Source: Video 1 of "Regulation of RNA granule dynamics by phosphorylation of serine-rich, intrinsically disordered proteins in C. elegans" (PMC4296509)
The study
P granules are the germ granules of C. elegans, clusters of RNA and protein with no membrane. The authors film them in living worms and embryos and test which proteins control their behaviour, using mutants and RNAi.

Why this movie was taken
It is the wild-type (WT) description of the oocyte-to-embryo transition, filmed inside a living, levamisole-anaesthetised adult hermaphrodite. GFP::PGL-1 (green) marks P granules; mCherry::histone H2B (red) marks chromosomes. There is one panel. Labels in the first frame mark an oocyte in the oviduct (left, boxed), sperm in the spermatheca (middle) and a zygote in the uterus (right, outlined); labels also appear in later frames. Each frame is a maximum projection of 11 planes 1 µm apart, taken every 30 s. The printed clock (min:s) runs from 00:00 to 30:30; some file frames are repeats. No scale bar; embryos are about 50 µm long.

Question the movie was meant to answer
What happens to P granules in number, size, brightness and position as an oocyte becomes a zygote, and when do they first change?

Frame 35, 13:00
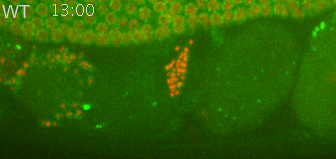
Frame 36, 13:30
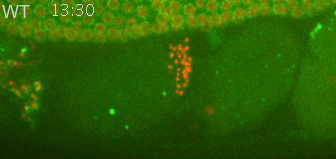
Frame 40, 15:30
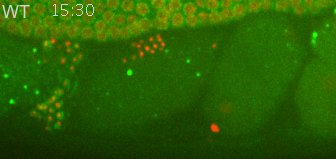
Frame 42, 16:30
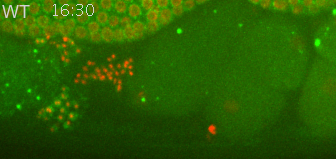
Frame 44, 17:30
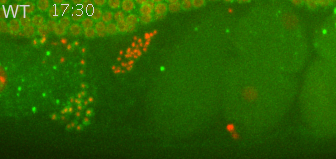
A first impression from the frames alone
Scattered puncta leave the maternal half as the polar body and maternal pronucleus appear, before any furrow and before the posterior cap. Seen: about twenty small PGL-1 puncta lie in both halves at 12:00-13:30. By 14:30-15:30 the maternal half is nearly empty and about six remain in the paternal half. Over the same 1-2 minutes a very bright compact H2B body and a soft H2B haze appear at the maternal end. A notch shows only at 16:30 and the cap grows from 19:00. Inference: one-sided dissolution may be triggered at exit from meiosis II, before visible cortical contractility, making polarity a two-step process (local loss, then local growth). Caveat: the sudden arrival of chromatin in view could also mean that the zygote turned, which would remove puncta from an 11 µm stack without dissolving them.

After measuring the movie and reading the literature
Germ granules leave the egg's front half early
In one of two wild-type worm zygotes that could be checked, germ granules vanished from the future front half about two minutes before any furrow was seen and about four minutes before granules built up at the back; the other zygote showed a different order, and the first egg was probably shifting in depth, so timing and cause are not secure.

First, what could not be done or went against the claim. The idea needs full-depth stacks, a polarity marker and mex-5/6 or spd-5 depletion; none exists in these files. The one replicate available, the wild-type embryo of Videos 2 and 3, shows a different order. Where its pronuclei are 0.72 of an egg length apart it has a furrow, 51 anterior peaks and 64 posterior ones; at the same separation the Video 1 zygote has none in the maternal half and three in the paternal. The order is therefore seen in one of two zygotes.

Within that zygote the observation holds. P granules reassemble in both halves by 12:00-13:30. Maternal and paternal counts are 9 and 5 at 13:00, 6 and 5 at 13:30, 2 and 3 at 14:00, 0 and 5 at 14:30, and the maternal half stays essentially empty for 12 minutes. Fine texture in the maternal half also returns to its level before assembly, while the paternal half stays grainy, so the loss is not just a threshold effect. Cytoplasmic brightness and noise do not change. The notch comes at 16:30 and cap growth at 18:30-19:00.

The cause is unproved. During the loss the polar body brightens from 13 to 191 units while the paternal nucleus stays constant, and a newly ovulated egg presses on the zygote. The maternal end probably moved in depth. Maternal chromatin had been faintly visible since 12:00, so its arrival is not a clock for meiotic exit. The paternal half dims briefly too, and the single 30 s step is not significantly one-sided. Against movement alone, no replacement puncta entered during 12 minutes with pronucleus and polar bodies in view. Most puncta faded near where they were; one may have moved poleward. My reading is real anterior clearing, early in this zygote, made to look sharper by movement.

Low sensitivity does not explain the order: raising the threshold in Video 2 to leave 13 anterior peaks still gives a decline over about two and a half minutes while posterior peaks rise.

The paper says anterior granules are quickly disassembled after meiosis as the zygote polarizes and draws this with posterior growth as one step. Smith et al. start MEX-5 and MEG-3 gradients at pronuclear formation but find PGL-1 still uniform during migration. Reich et al. tie symmetry breaking to meiosis II timing. What remains new is one example of early loss, not a two-step mechanism.

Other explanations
1. Loss mainly from tilt/roll out of the 11 µm stack (about 28%). For: polar-body brightening, ovulation push, and disagreement with the dissected embryo at matched stage. Against: no replacement puncta for 12 min. True depth cannot be measured from projections.
2. Shrinkage everywhere, with the asymmetry produced by few counts and low sensitivity (about 9%). For: paternal amplitude dips 81 to 34; single-step comparison not significant; only 5-10 puncta per half seen against 50-64 in the dissected embryo. Against: maternal texture returns to the granule-free level while paternal does not. Raising the threshold in Video 2 until about 13 anterior peaks remain at its start (threshold 25: 13 anterior, 25 posterior) does not reproduce the Video 1 order: anterior peaks fall to 0 over about 2.5 min while posterior ones rise to 38.
3. Transport toward the paternal pole by cytoplasmic flow (about 8% as main cause; may contribute). For: one punctum seems to move poleward, remaining puncta cluster at 0.7-1.0 of the axis. Against: most maternal puncta fade near where they were; paternal number does not rise by the number lost.
4. Bleaching, display change or whole-field focus failure: rejected.

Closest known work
Nearest opened: PMC4296509 (source, opened in part): same strain and phenomenon, anterior disassembly after meiosis. Left as new: only that in 1 zygote the loss comes before the visible furrow and before posterior growth.
PMC5262379 (Smith et al. 2016, opened in part): MEX-5 and MEG-3 begin opposing gradients during pronuclear formation and migration, a possible mechanism for early loss; but it reports PGL-1 still uniform at that stage (fixed embryos), which counts against early PGL-1 loss.
PMC6584329 (Reich et al. 2019, opened in part): in utero PAR timing; anaphase II timing is tightly correlated with symmetry breaking, which follows meiosis II as the centrosome matures. P granules are not the subject of the passages read.
PMC12107180 (search result only): MEX-5 dissolves PGL-3/RNA condensates in vitro.
Brangwynne et al. 2009 was not opened; what I recall of pre-polarity shrinkage there is unchecked.

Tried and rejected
Automatic ellipse fitting gave no output; hand-drawn outlines were used. Threshold 12 and thresholds 8 and 10 all give an empty maternal half from frame 38 or 39. Bleaching, duplicate frames and display rescaling rejected. Added for this version: sub-threshold texture in both halves, raised thresholds in Video 2, and alignment by pronuclear separation; the first supports real one-sided loss, the third counts against a general order. Z motion could not be measured from projections. Time labels printed in a check are wrong (file frames are about 2.7 s apart); the clock in a check was used. Late anterior peaks in Video 2 (threshold 8) include inverted-control peaks of similar number, so small residual counts there are not trusted. The far-right embryo in Video 1 is already polarized when it comes into view and the newest zygote never reaches this stage, so neither is a repeat.

